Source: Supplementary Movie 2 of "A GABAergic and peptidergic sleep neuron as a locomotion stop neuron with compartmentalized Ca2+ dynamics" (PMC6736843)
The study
The authors use light to activate RIS, a single GABA- and neuropeptide-releasing neuron in the head of C. elegans, and record what happens to locomotion, feeding, muscle and neuron activity, and which transmitters are involved.

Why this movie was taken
It is a comparison for the RIS experiments. Here the light-gated channel channelrhodopsin-2 (ChR2) is expressed not in RIS alone but in GABA neurons, under the unc-47 promoter; blue light depolarises the cells that carry it. One freely moving worm is shown in a single panel, as a dark body on a green background. The green is not described as a fluorescent marker. The paper's general protocol for young adults is 10 s without blue light, 10 s with 470 nm light and 10 s without, with only the anterior half lit; whether this movie follows it exactly is not stated. No clock, light marker or scale bar is visible in the two frames checked, and frame rate and scale are not given.

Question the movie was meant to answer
How do the worm's movement and body posture behave before, during and after photostimulation of its GABA neurons?

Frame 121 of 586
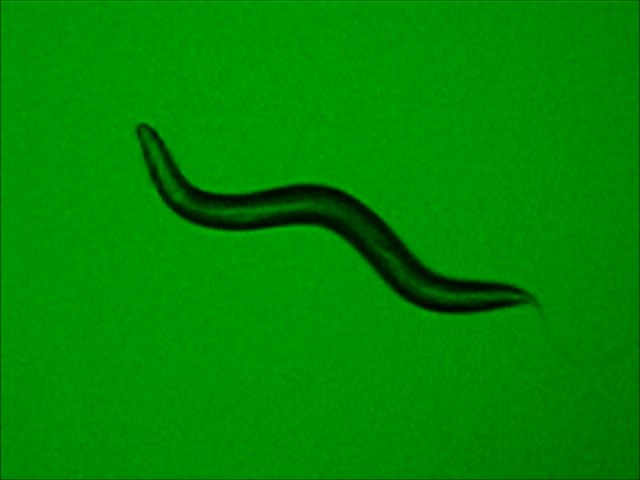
This worm crawls by passing alternating dorsal and ventral bends along its body, and the frame catches it holding such a posture. Cholinergic motor neurons contract the body-wall muscle on one side while also exciting GABAergic D-type motor neurons, which relax the opposing muscle. The pressurised body and elastic cuticle turn this imbalance into a bend. Worms normally crawl lying on one side, so these bends lie in the plane of view, although which side is ventral cannot be told here.

The unc-47 promoter belongs to the vesicular GABA transporter gene and should place ChR2 in the D-type motor neurons, the RME head neurons, AVL, DVB and RIS itself. Blue light should therefore drive GABA release onto muscle on both sides at once; in earlier work this relaxed and lengthened the body and stopped locomotion. The comparison tests whether RIS halts the animal in a different way, without general muscle relaxation.

The muscles now hold clear, opposite-sided contractions: the body forms smooth alternating curves from the blunt head to the whip-like tail, with the neck and head bent to one side. This posture fits an active, unrelaxed motor system, probably before stimulation, but a single frame cannot show movement or its direction, or confirm that the light is off.

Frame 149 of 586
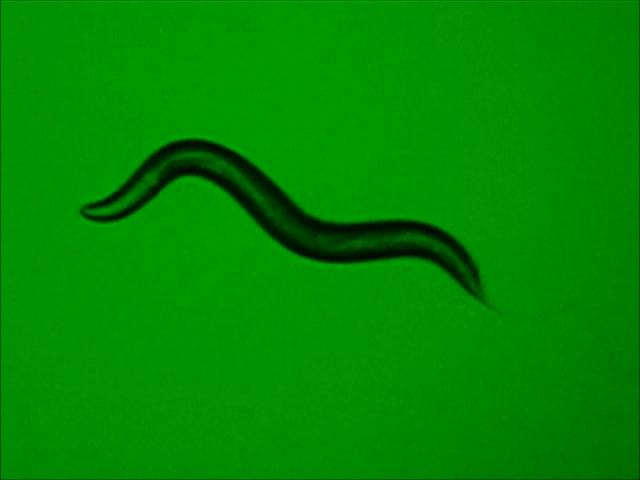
The worm is crawling forward: its motor circuit starts bends at the head and passes them toward the tail. The head first reverses its bend at the tip and deepens it into a strong curve, which then settles into the neck while the tip begins to bend back the other way. The older bends shift rearward along the body, and the opposite-sided one from midbody now reaches the tail.

In other work, B-type cholinergic motor neurons propagate forward waves partly by sensing the bend of the segment ahead, and the RME neurons limit how far the head swings. Similar coupling probably operates here, with D-type neurons relaxing the muscle opposite each contraction.

No stall, flattening or obvious lengthening appears, so GABA release is evidently still patterned rather than simultaneous on both sides. This strengthens the earlier reading of a pre-stimulation state, without proving the light is off. Speed remains uncertain because the camera or stage may be following the animal.

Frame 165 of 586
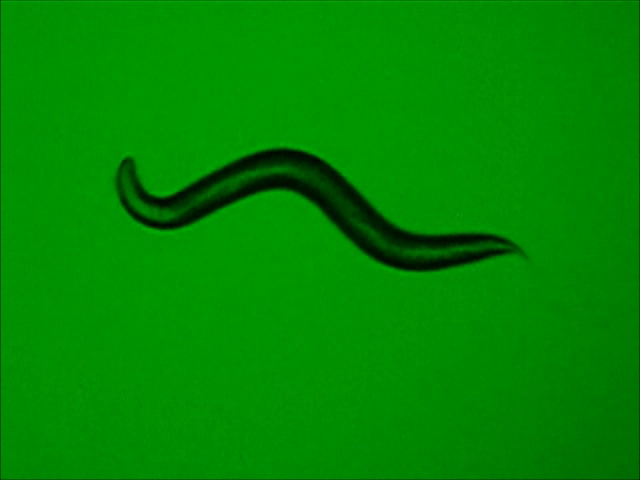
The worm keeps crawling forward, and its head motor circuit completes the reversal that had just begun at the tip. The tip's slight curl deepens into a hook reaching back into the anterior neck, while the opposite bend behind it slides toward midbody. The next bend moves into the posterior body, and the oldest is nearly spent at the tail tip.

In other work, the cholinergic SMD and RMD neurons drive such head swings, while RME neurons release GABA to limit them. If ChR2 were strongly driving RME, the head should swing less, so this deep hook argues against effective stimulation so far.

Along the body, contraction and relaxation still alternate between sides, with no obvious lengthening. The bends drift through the field together, away from the head's direction, while moving tailward along the body. This fits forward travel along a sinuous track with a stage or camera following. The uneven steps in movement may come from repeated video frames, so they are not good evidence of motor pauses.

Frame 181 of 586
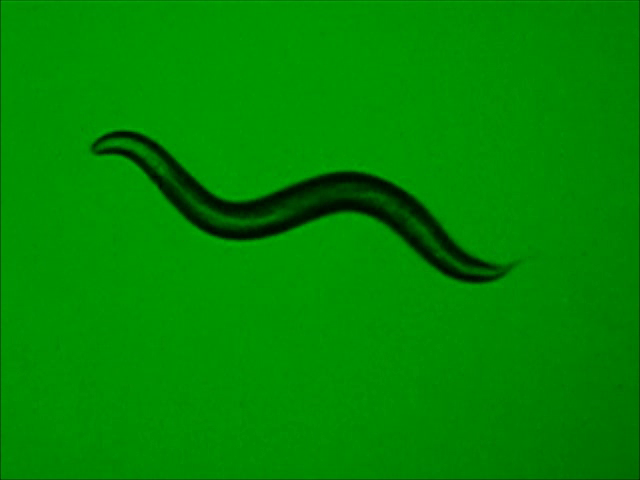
The worm continues forward crawling, and its head muscles now swap sides again. The hook relaxes as the head swings out nearly straight, then the tip curls the opposite way. The bend that made the hook does not disappear: it broadens and passes through the neck into the anterior body. The midbody bend moves rearward, and the next one reaches the tail, whose fine tip flips to the other side.

Strong ChR2 drive of RME could also straighten the head, but it should not readily produce this prompt opposite curl. Ordinary alternation is the better explanation, probably with the head's cholinergic neurons exciting one side while GABA release helps end contraction on the other.

The head-to-tail span grows mainly because the hook unfolds, so it is not good evidence of muscle relaxation. The head's previous reversal began about 25 frames earlier, and midbody bends alternate at a similar pace, which gives a baseline half-cycle against which any later slowing can be judged.

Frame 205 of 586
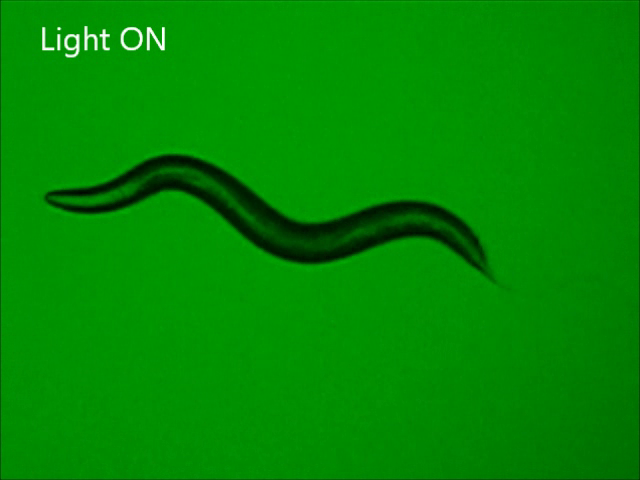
The worm's forward wave stops and its body lengthens just as its GABA neurons are stimulated. Before the "Light ON" label appears, the wave still runs: the head's curl deepens, passes into the neck, and the tip begins to uncurl and swing back. Within about five frames of the label the bends stop moving along the body altogether, and the head stays almost straight instead of building the next curve. The label, and a faint brightening of the whole field that comes with it, confirm that the earlier crawling was pre-stimulation.

ChR2 probably depolarises D-type and RME neurons together. Their GABA would open UNC-49 chloride channels on muscle, a response fast enough for this arrest. Stimulated RIS could contribute, since unc-47 should also drive ChR2 there.

Length along the body rises by about 4% over the same few frames, and features inside the body move apart all the way from neck to tail, so the body itself stretches, beyond what the straightening head adds to its span. Muscle on both sides has evidently lost tone, and other worms with ChR2 in GABA neurons lengthen by a similar amount (PMC9315411). The body bends nevertheless persist, so either some tone remains or the slackened body is held in place by the substrate.

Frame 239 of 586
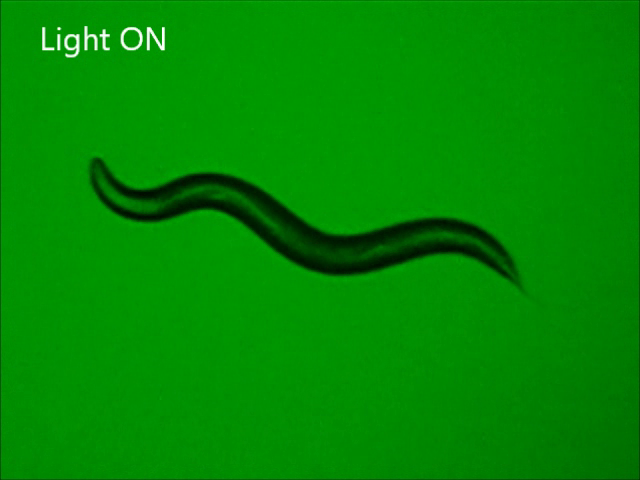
The worm's body wave is now stalled, although its head can still bend. The anterior, midbody and posterior bends keep almost the same positions along the body, while the head tip curls and the curve deepens and spreads slightly into the neck. The head was therefore delayed in building its next curve, not prevented from doing so.

The contrast suggests that ChR2-driven GABA release disrupts wave propagation more than head bending. D-type neurons probably inhibit muscle on both sides, weakening the new contractions and bend feedback needed to carry the wave rearward, while cholinergic SMD and RMD neurons may still overcome RME inhibition at the head.

The body stays about 2–3% longer than before light, and the anterior body bends become slightly shallower, both consistent with partial loss of muscle tone. The lengthening is already a little less than at its start, although the wave has not moved. The whole body shifts tailward almost rigidly, then nearly stops before a small final shift. With no wave travelling headward, stage movement or slippage is more likely than active reversal.

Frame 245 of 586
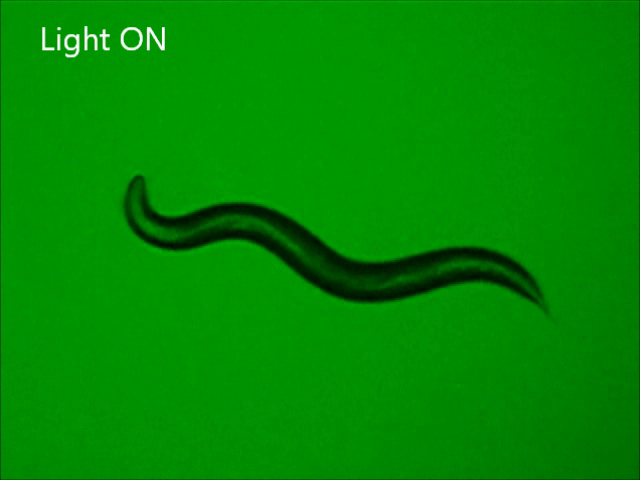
The worm's body wave stays arrested under light while the head keeps bending, so the GABA neurons have not silenced all its muscles. The head curls further toward the side it was already bending to and stands more steeply against the neck, but this bend does not travel into the body. Cholinergic head motor neurons probably still drive it against RME inhibition, which in other worms limits head bending when RME alone is stimulated (PMC4854516). Light confined to the anterior half would not easily explain a spared head, whereas different balances of excitation and GABA release in head and body could.

The anterior, midbody and posterior bends keep nearly the same depth and spacing. The head-to-tail span shortens slightly, largely because the head curls, but measured along its own axis the body remains about 2% longer than before light, so its muscles are still partly relaxed. Residual muscle tone or substrate resistance may hold the bends.

The whole worm again shifts tailward and sideways almost as one piece, which fits stage movement better than crawling. Over only six frames, this supports a continuing stall without showing its full extent.

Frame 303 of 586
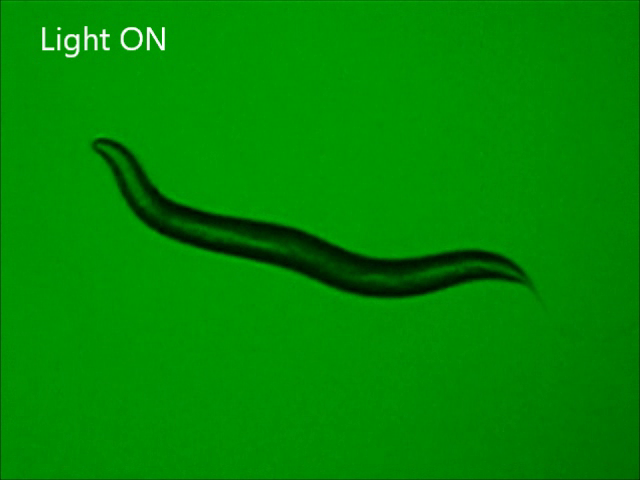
The worm's body-wall muscles are now losing their opposing contractions, so the body bends flatten largely in place instead of travelling to the tail. The anterior body bend goes first, fading early until that stretch is almost straight. The midbody bend then becomes shallower, and the posterior one less so, while both creep only slightly tailward over a span that held more than two head half-cycles before stimulation.

ChR2-driven GABA probably reduces muscle tone on both sides, letting the elastic cuticle straighten the body. The delay suggests that residual tone or substrate resistance held the earlier posture only temporarily. The front-to-back gradient would fit stronger anterior illumination, if used here, but pulling by the head could contribute.

The head still moves: it opens, curls back, then swings out and finally curls its tip the opposite way, so its cholinergic drive survives. The span grows by about 7%, mostly through unbending. Length along the body stays 2–3% above its pre-light value without rising further, so the flattening follows muscle relaxation that was already established.

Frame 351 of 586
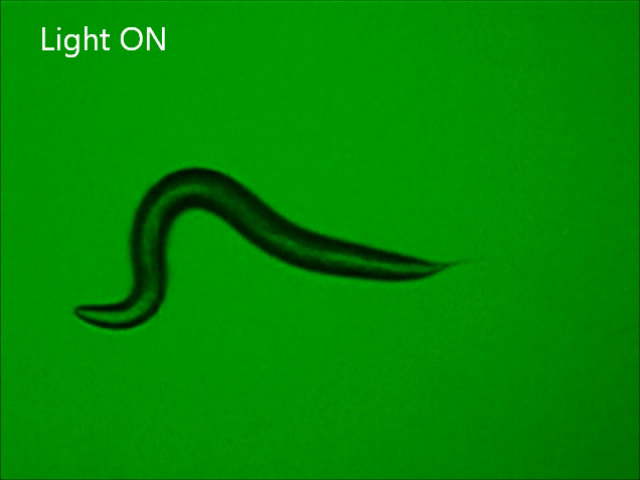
The worm's motor circuit regains a travelling wave although the "Light ON" label remains, so the arrest is now giving way. A new bend starts at the head tip, deepens through the neck and settles in the anterior body, and the tip then curls the opposite way. This head half-cycle takes a little over 30 frames, somewhat slower than the roughly 25 before light. The older neck bend moves rearward and merges with the shallow posterior bend as the midbody bend disappears. The tail tip switches sides and advances toward the head, indicating renewed forward progress rather than head swinging alone.

B-type cholinergic drive therefore seems to overcome GABA inhibition at the front first. ChR2 desensitisation, reduced GABA release or UNC-49 desensitisation could explain this escape; weaker effective light is also possible.

The posterior body remains nearly straight, so recovery is uneven. The head-to-tail span shrinks because the anterior body bends deeply. Length along the body also falls back from 2–3% above its pre-light value to that value, so muscle tone returns together with the wave. In other worms too, lengthening driven by ChR2 in GABA neurons declines while the light is still on (PMC9315411). The earlier flattening was thus a temporary loss of opposing contractions, not lasting paralysis.

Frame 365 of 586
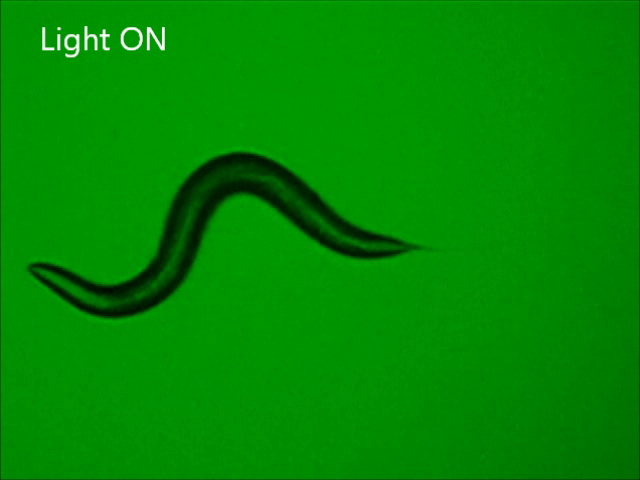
The worm's motor circuit now carries the recovered wave along nearly the whole body, while the "Light ON" label is still present. The curl begun at the head tip spreads into a broad neck bend, the anterior body bend opens slightly as it moves to midbody, and the previously shallow posterior bend tightens as it nears the tail. The posterior body has therefore caught up with the front. At the end, the head tip levels off and may be starting its next reversal.

B-type cholinergic neurons have probably regained enough drive for bends in front to recruit muscle behind, with D-type neurons again inhibiting mostly the opposite side. Fading ChR2 current or GABA release could allow this, though the posterior curve could be partly passive, following the body ahead.

The head advances and the tail follows, supporting forward crawling. However, the midbody bend shifts tailward in the field too, so slippage or stage movement prevents a reliable speed estimate. The slightly longer head-to-tail span reflects opening bends, not clear muscle relaxation.

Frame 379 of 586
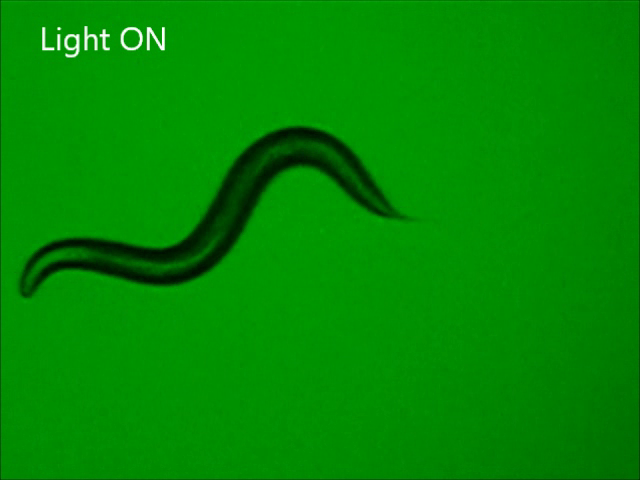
The worm's motor circuit completes a head reversal and keeps sending bends along the whole body with the "Light ON" label still present, so the recovery is holding. The head tip levels, wavers briefly and then curls quickly into a hook. The former neck bend shifts into the anterior body, the midbody bend enters the posterior body with little loss of depth, and the old posterior bend runs out at the tail.

Because that bend stays deep as it moves rearward, posterior muscle is probably being actively recruited by B-type cholinergic neurons, although passive following is still possible. The deep head hook suggests that any RME inhibition is too weak to restrain the swing. GABA release has probably waned or been outweighed, but this movie cannot separate ChR2 desensitisation from transmitter or receptor fatigue.

Body length and head-to-tail span barely change, so general relaxation is not evident. The head stays almost fixed in the field while bends pass rearward, which fits camera-followed crawling or slippage.

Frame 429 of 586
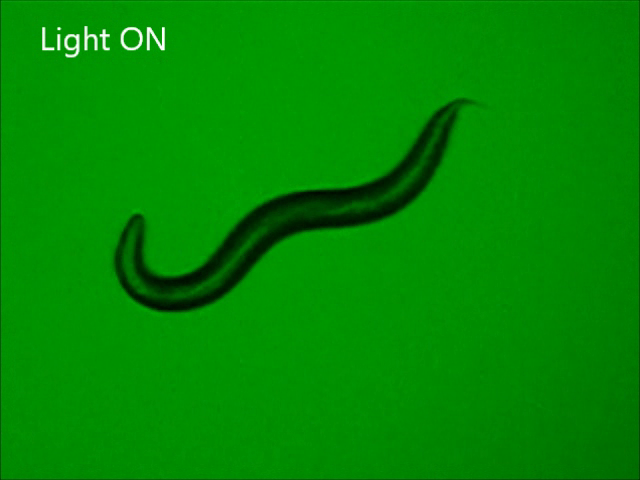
The worm's forward wave slows again with the "Light ON" label still present, while its head makes its deepest turn of the sequence so far. The neck bend first deepens and moves rearward. The head tip then reverses, and the new bend grows into a wide hook through the neck. The former neck bend reaches midbody, the bend ahead of it enters the posterior body, and the old posterior bend runs out at the tail. Soon after the head reverses, these bends travel at only about half their pre-light pace.

The head has held this side for about 40 frames without another reversal, against a baseline half-cycle near 25. SMD drive probably outweighs RME inhibition here; sustained one-sided drive could also be ordinary steering, but steering alone would not obviously slow the wave in the rest of the body.

The midbody and posterior bends become shallower as they travel, so contraction is not fully restored. Residual D-type GABA release could both weaken and slow them, although stretching by the turning front could also contribute. Unlike the earlier flattening, they keep moving and the body stays near its pre-light length, so this is partial, irregular crawling and not a second arrest. Field drift still prevents a speed estimate for the worm itself.

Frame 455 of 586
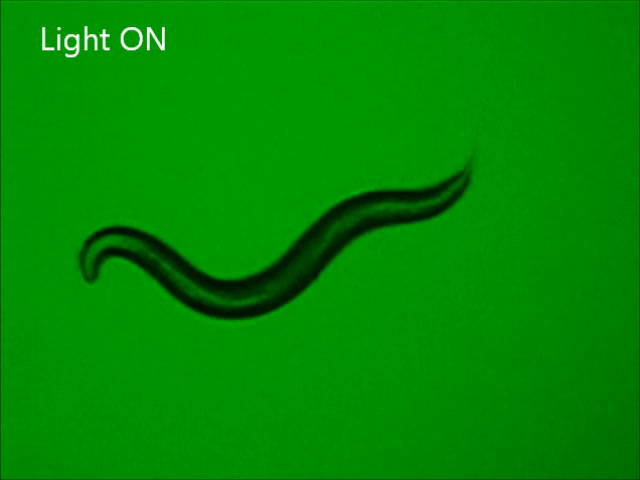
The worm's motor circuit ends its prolonged head turn and starts the next forward wave, with the "Light ON" label still present. The hook first opens while the tip keeps its side, then the tip swings across and curls into a tight opposite hook. The old side was held for roughly 50 frames, about twice the pre-light half-cycle, but the reversal itself takes only about 15. The body wave also stayed slow until this reversal and quickens as the head swings, so the delay was shared by head and body. Residual ChR2-driven GABA release could slow both; a steering bias could add to the long turn, and one long cycle cannot separate them.

The wide neck bend settles into the anterior body, the midbody bend moves into the posterior body, and the old posterior bend runs out as the tail tip swings round. The midbody bend keeps much of its depth as it travels, so the shallowing noted earlier was not progressive. B-type cholinergic neurons are probably still recruiting posterior muscle, with any remaining D-type inhibition too weak to stop propagation. The larger head-to-tail span reflects the unfolding hook, not relaxation.

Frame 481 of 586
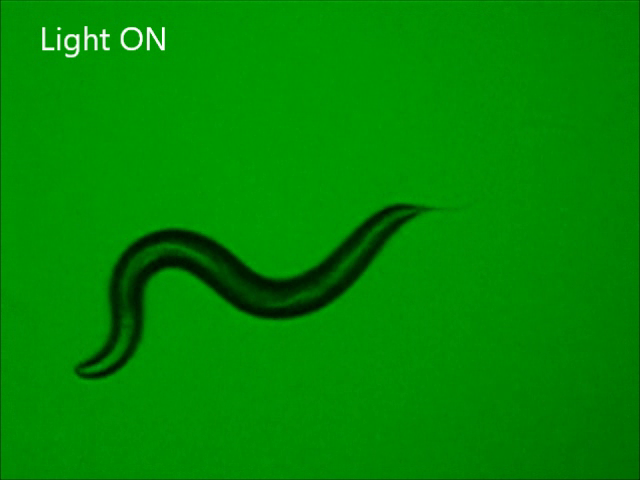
The worm's wave keeps moving more briskly with the "Light ON" label still present, after the slow spell that accompanied the prolonged head turn. The head hook deepens, then straightens as its tip swings across and curls to the other side. This reversal begins just under 30 frames after the last one, close to the pre-light half-cycle, whereas the one before took about twice as long. The head rhythm is therefore irregular under light and not uniformly slow, which fits either inhibition that varies as GABA release wanes or bouts of steering.

The hook's bend passes through the neck into the anterior body without losing depth, the midbody bend moves rearward and stays strong, and the old posterior bend runs out at the tail tip. The wave travels at about four-fifths of its pre-light pace. B-type cholinergic neurons probably still recruit each segment in turn, with D-type inhibition again mostly one-sided.

After the head starts to unfold, the bends drift only slowly in the field while the head advances and the tail follows along the curved path. This is better evidence of real forward crawling with modest slippage than the earlier intervals gave.

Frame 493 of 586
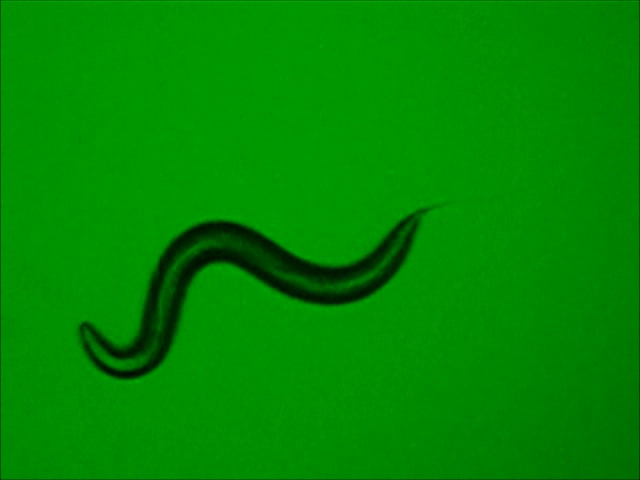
The worm's motor circuit keeps its forward wave going as the "Light ON" label disappears, with no obvious change in its movement. The head curl deepens into a hook, the anterior bend moves toward midbody and the posterior bend moves toward the tail. Equally quick hooks formed under light, so ordinary head swinging explains this one.

The label may not mark the true end of stimulation. A faint brightening of the whole field, which began together with the label, persists to the end of this interval, so blue light is probably still on. The unchanged depth and spacing of the bends therefore cannot show what GABA neurons do in darkness. The wave still travels at about four-fifths of its pre-light pace, while its bends are about half again as deep as before stimulation.

If the light lasts the protocol's 10 s, the frame rate is near 30 per second: a pre-light head half-cycle lasts about 0.8 s, and the wave recovered roughly 4–5 s into stimulation. The head and tail barely advance in the field as bends move tailward, so slippage or stage movement again obscures speed.

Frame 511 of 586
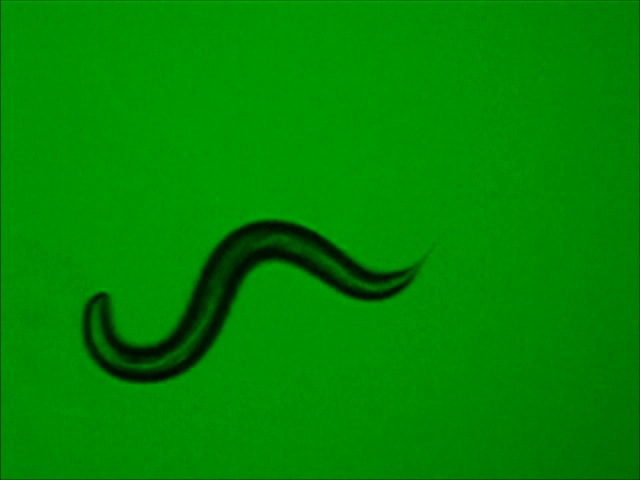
The worm's body begins to shorten as blue light probably goes off, while its crawling wave keeps running. The faint brightening of the field that accompanied stimulation fades in the middle of this interval, nearly 20 frames after the label vanished. Length along the body, close to its pre-light value until then, falls to about 3% below it over the next several frames. This suggests muscles on both sides gain tone together when ChR2 stops driving GABA release, probably because cholinergic excitation is briefly less opposed.

The sharp head hook broadens into a wide neck bend whose base enters the anterior body. The next bend opens slightly as it moves into midbody, while the posterior bend shortens as it nears the tail and the tail tip swings round. B-type cholinergic neurons probably recruit successive segments at about the same pace as late under light. Sharper bending of the head cannot easily account for the shortening, since equally deep head turns under light left body length unchanged. A slight loss of focus makes its exact size uncertain.

The nose briefly opens outward, then curls in again on the same side. This resembles a small foraging movement, which in other work involves RMD neurons, more than a completed head reversal. Bends shift tailward in the field while the head barely advances, so propulsion remains hard to judge against slippage or stage movement.

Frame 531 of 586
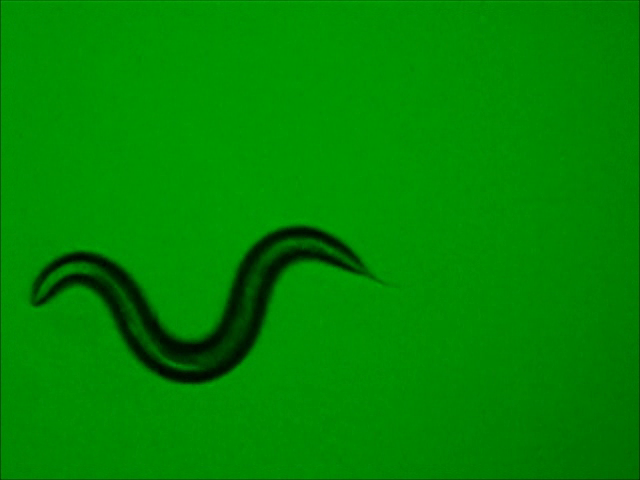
The worm completes its first full head reversal in the dark, and its motor circuit carries the wave to the tail without any pause. The nose briefly holds its inward curl, then flips across within a few frames. The new bend starts at the tip and spreads into a broad neck curve, which supports reading the earlier nose movement as foraging, not the start of this reversal. The reversal comes nearly 50 frames after the previous one began, about twice the pre-light half-cycle, so most of this long turn was probably still spent under light.

The former neck bend tightens as it moves toward midbody, and the next bend sharpens as it enters the posterior body. Bends that deepen as they travel suggest that B-type cholinergic drive is recruiting muscle actively, with D-type GABA release again relaxing mainly the opposite side.

The body shortens a little further, to about 4% below its pre-light length, then starts to lengthen again while the bends stay half again as deep as before stimulation. This fits a rebound in muscle tone after light, probably with excitation briefly stronger relative to GABA inhibition, although softer focus limits precision. Head and tail both advance, the clearest forward progress since light-off, although bends drifting tailward in the field still point to slippage or stage movement. The longer head-to-tail span comes from the unfolding head.

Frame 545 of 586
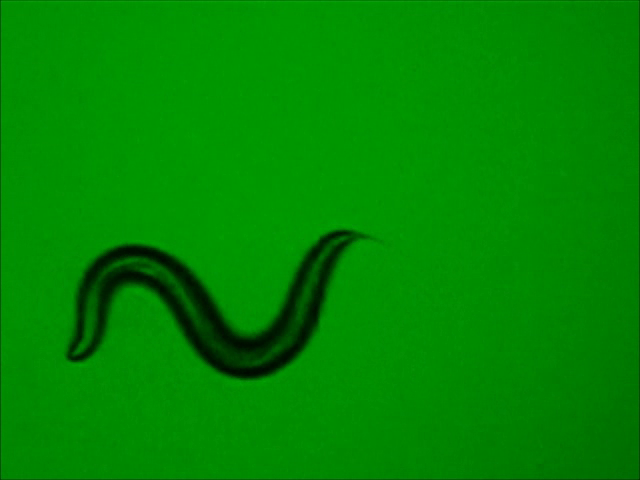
The worm's motor circuit sustains its forward wave in the dark, and the wave now travels at its full pre-light pace. The neck bend deepens as it passes into the anterior body, the midbody bend travels into the posterior body with little loss of depth, and the old posterior bend is nearly spent at the tail. Contraction is therefore being renewed along the body, probably by B-type cholinergic neurons, with D-type neurons relaxing the opposite muscle. Bends remain clearly deeper than before stimulation, so pace has returned to normal before amplitude.

The head first keeps curling the same way, then its tip straightens and turns outward in the last few frames. This would be a reversal just under 30 frames after the last, close to the pre-light half-cycle. The bend is still confined to the nose, however, so an RMD-driven foraging movement could look the same.

Head-to-tail span shortens mainly because of the deepening front bend, but the body also remains about 2% shorter along its own axis than before light, so extra muscle tone may persist. The tail follows the body's path, while the head and bends drift tailward in the field, so net progress stays uncertain.

